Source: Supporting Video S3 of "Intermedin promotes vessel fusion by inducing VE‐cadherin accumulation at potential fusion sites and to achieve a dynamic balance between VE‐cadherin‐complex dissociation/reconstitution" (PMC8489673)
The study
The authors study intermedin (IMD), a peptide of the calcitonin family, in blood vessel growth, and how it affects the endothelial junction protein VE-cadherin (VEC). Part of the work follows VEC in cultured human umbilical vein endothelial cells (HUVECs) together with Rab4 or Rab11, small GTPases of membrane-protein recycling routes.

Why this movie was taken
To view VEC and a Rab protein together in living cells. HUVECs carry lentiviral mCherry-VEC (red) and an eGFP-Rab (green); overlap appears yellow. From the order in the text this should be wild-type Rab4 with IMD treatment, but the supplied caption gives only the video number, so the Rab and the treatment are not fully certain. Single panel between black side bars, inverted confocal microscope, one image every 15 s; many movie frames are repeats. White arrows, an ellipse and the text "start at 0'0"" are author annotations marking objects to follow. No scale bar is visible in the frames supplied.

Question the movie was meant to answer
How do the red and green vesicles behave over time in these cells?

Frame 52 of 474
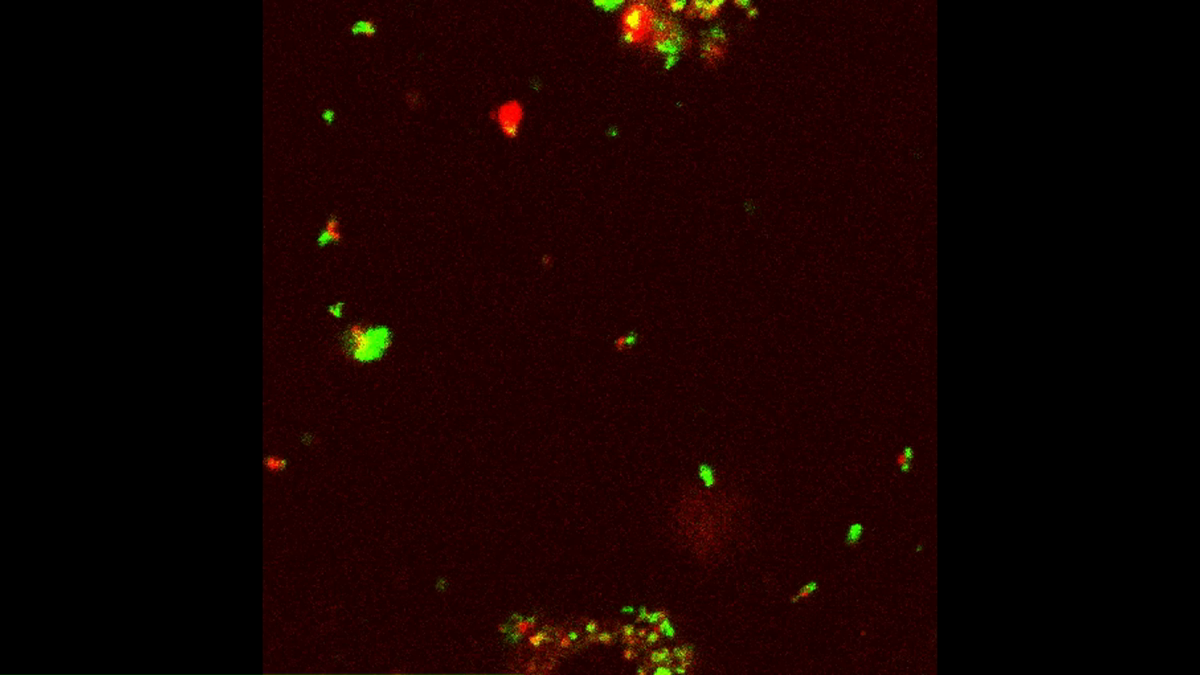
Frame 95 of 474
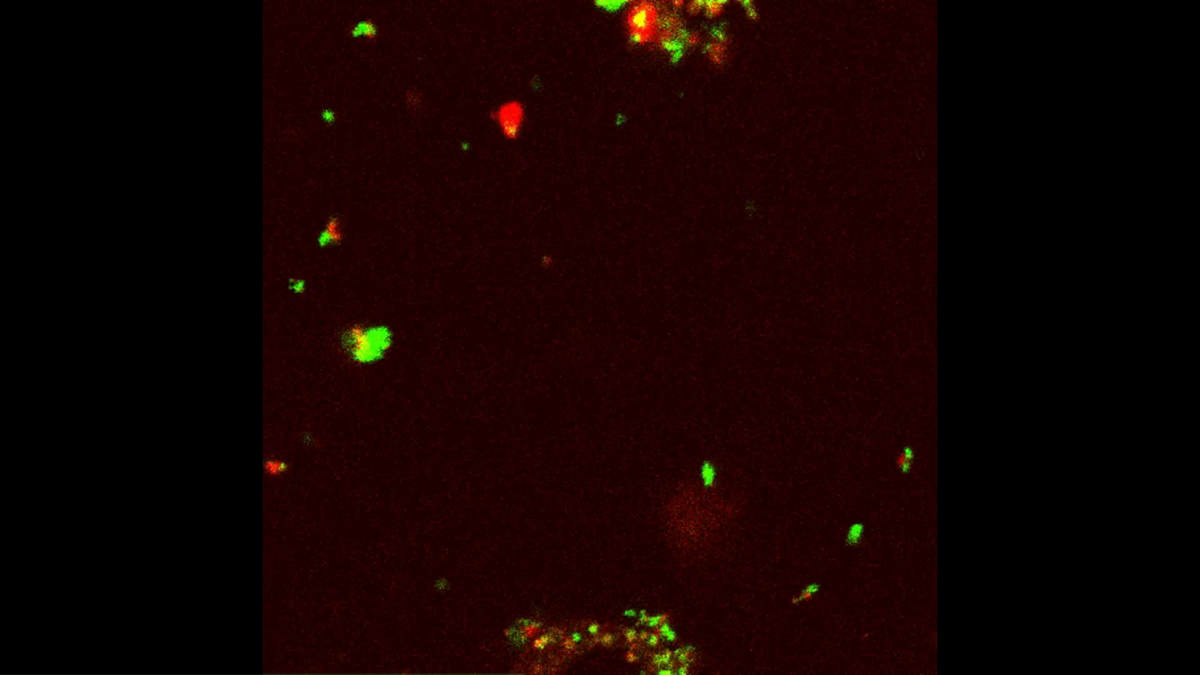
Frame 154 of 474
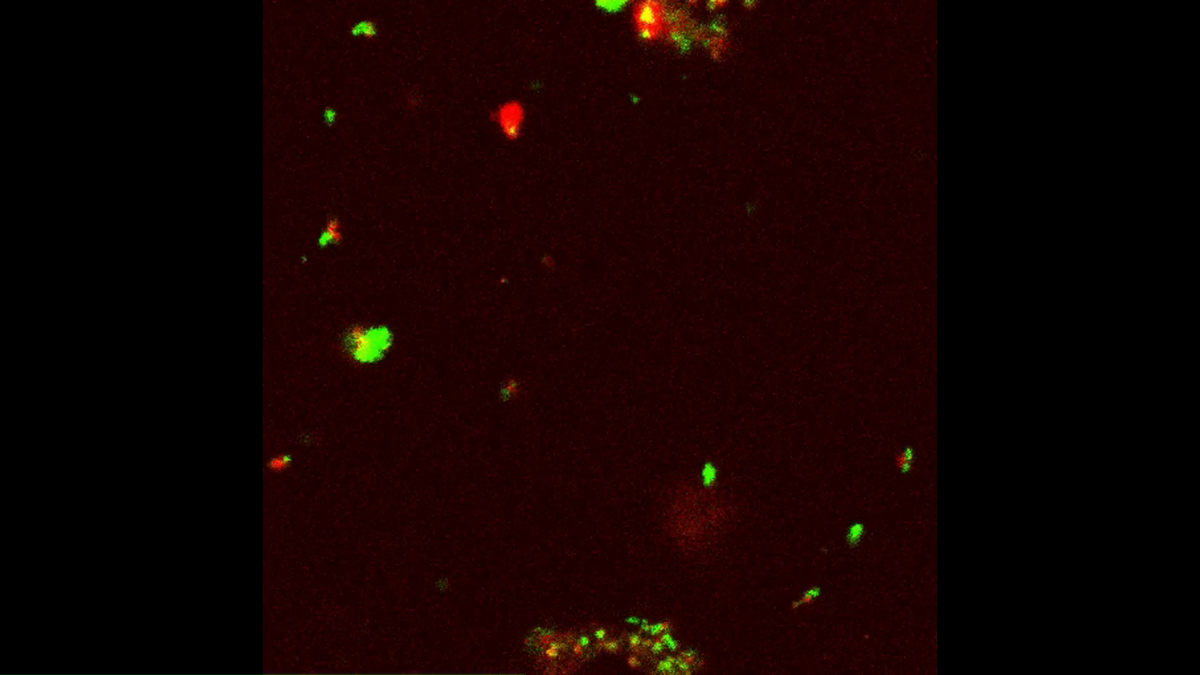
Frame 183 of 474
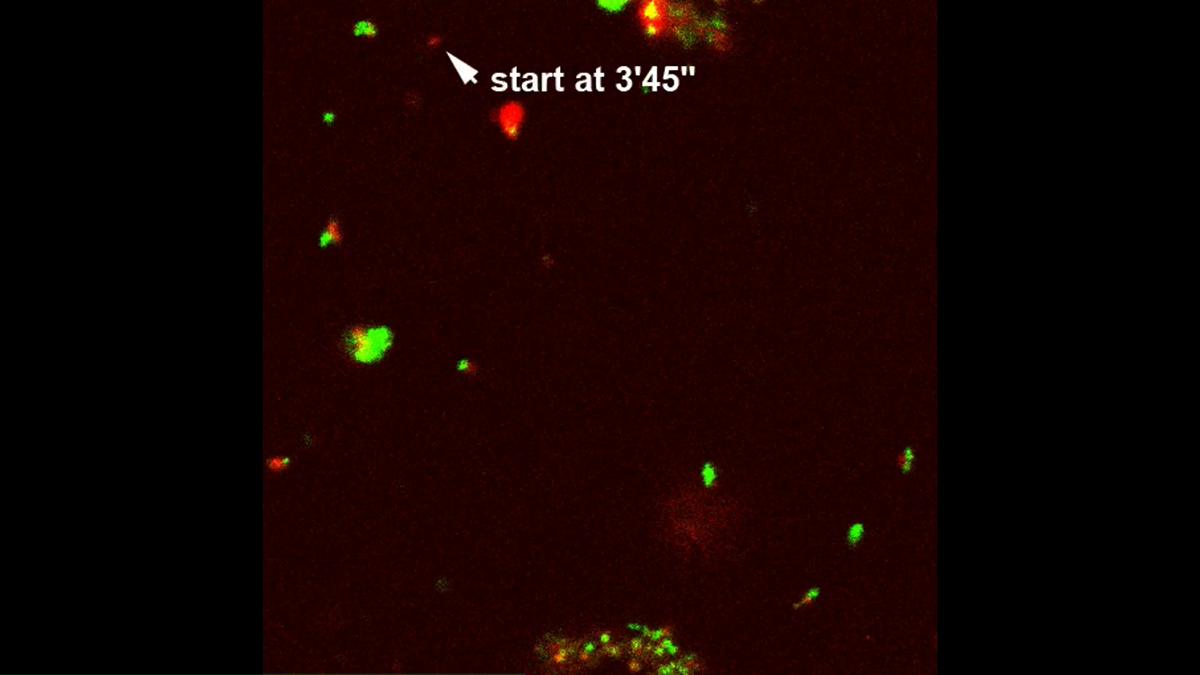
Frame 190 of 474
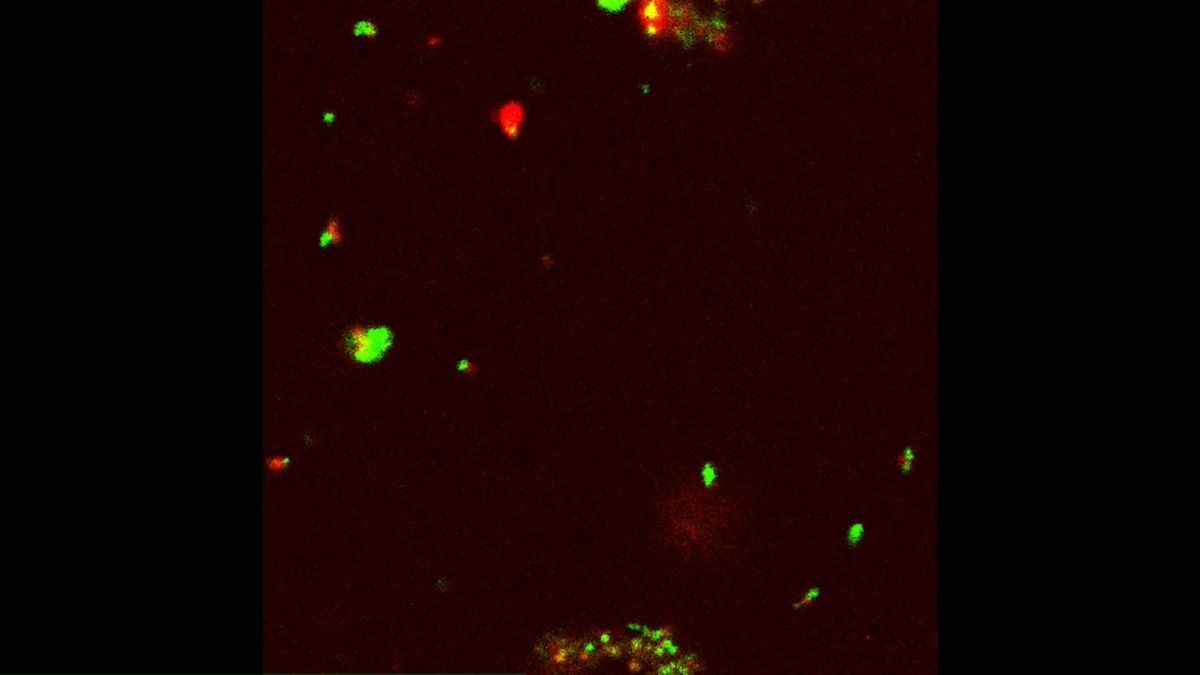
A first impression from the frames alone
Sharp mechanical boundary: the mixed cluster lurches away while a Rab compartment beside it stays. Seen: two small Rab vesicles creep toward the upper cluster from about frame 52 and have sped up by frame 214. Between frames 214 and 241 the VEC-rich part of the cluster leaves view. A strongly Rab-positive compartment that sat next to it at the start is still at nearly the same place in frames 227-468, and a faint Rab haze to the side of the creeping vesicles holds still throughout. Inference: the moving and stationary structures are probably on different mechanical supports, such as two overlapping cells, or a detaching cell region beside an adherent one. Slow pull followed by sudden release would fit tail retraction or rupture of an adhesion. The authors circled this cluster as an object to follow, so joint VEC and Rab movement inside it could be bulk displacement rather than membrane traffic.

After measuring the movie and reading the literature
Circled vesicle cluster lurches away with two followers
In one of six movies, a vesicle cluster the authors circled as an object to follow speeds up and lurches out of view with two trailing vesicles while most of the field stays still, which looks more like part of a cell pulling back than like vesicle transport, although no membrane was imaged to prove it.

What could not be tested comes first. No membrane, transmitted light, depth or adhesion signal exists here, so why this cluster moved is inference. It is one event, in one of six movies examined.

The authors circled a mixed red and green cluster at the top of the field. Two small Rab vesicles below it creep toward it at about 3 and 2 pixels per 15 s. Near frames 205-219 they speed up, to 17 and 12 pixels in one interval, as the cluster also quickens. Between frames 219 and 227 the cluster shifts 15-17 pixels up and right, and by 241-249 it is almost gone. Objects elsewhere move less than half a pixel and frame noise is normal, so this is neither drift nor a cut. The pattern translates with a correlation of 0.95, so loss of focus alone does not explain it, although dimming suggests some blur or lifting.

The neighbour that was said to stay is only partly still. It is the same object throughout, but it shifts about 4 pixels at the same step and later recedes until little is left. The truly still objects are the red blob and the faint haze.

The best reading, about 65%, is a cell margin pulling back and finally letting go. The shared final acceleration and the shrinking gaps between vesicles and cluster favour it. Several measurements count against it: early steps of the two vesicles are only weakly correlated (0.27, n=24); early paths converge rather than run parallel; most shrinkage came during the creep; and the cluster itself did not compact further at the lurch (65 to 66 pixels). The largest jump, 43 pixels, rests on an inferred identity. Sliding of overlapping cells or separate motor transport remains possible.

Five other movies gave no established repeat, but the scan is a weak control: in this movie it caught the step before the peak, and flagged cases in Videos S4, S5 and S7 were not inspected.

Figure 7C shows this cluster leaving, with an arrow at the ellipse, under a legend about long-range moving vesicles. The passages read do not discuss cell retraction. Abrupt tail retraction through release of adhesions is already known (PMC10881163). What is left is a narrow caution: this one marked object probably moved with its cell. Whether it entered the plotted numbers is unknown.

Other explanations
1. Motor transport of A and B toward a cell centre, with the cluster moving separately: 13%. For: weak early coupling, converging directions. Against: joint final acceleration.
2. Two overlapping cells, the upper one sliding or rounding up: 15%; not excluded and overlaps with the best explanation. For: moving and still objects side by side. Against: the neighbour compartment responds at the same step, though it could be dragged.
3. Cluster only left focus: 5%. For: Y peak 206->104 and red lobe 111->69 at the lurch. Against: measured translation at r=0.95, Y back to 154 in the next picture, other objects unchanged. Some lifting or motion blur may contribute.
4. Stage jump, splice or repeated frames: <1%.
5. Top-edge signal is a later arrival: <1%.

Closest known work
Nearest opened: PMC10881163 (passages), which says tail retraction in mesenchymal cells is rather abrupt and often passive through release of adhesions. Same kind of event; different cells, no VEC/Rab vesicles. PMC8489673 (source, opened): shows this event in Fig 7C as long-range movement. Not opened, search openings only: PMC6863396 (rear retraction and membrane tension), PMC9786993 (retraction fibres and migrasomes), PMC6510885 (VEC recycling). What is left as new: only that a VEC/Rab4 cluster marked as a moving object in this movie was probably displaced with its cell.

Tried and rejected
Splice or stage jump: rejected. Pure defocus: rejected as sole cause. Fully stationary top compartment: rejected. Pre-lurch coupling of A and B: tested, weak (r=0.27), counts against the reading. Earlier draft claim that all parts move the same way throughout: withdrawn, true only at the lurch. Earlier draft claim that the scan flags the lurch peak and that most S4 flags are single objects: withdrawn (a check flags the preceding step; S4 list is incomplete). One scan returned nothing and one crashed. The first tracker locked onto annotation text at frames 183/198, so these were dropped.

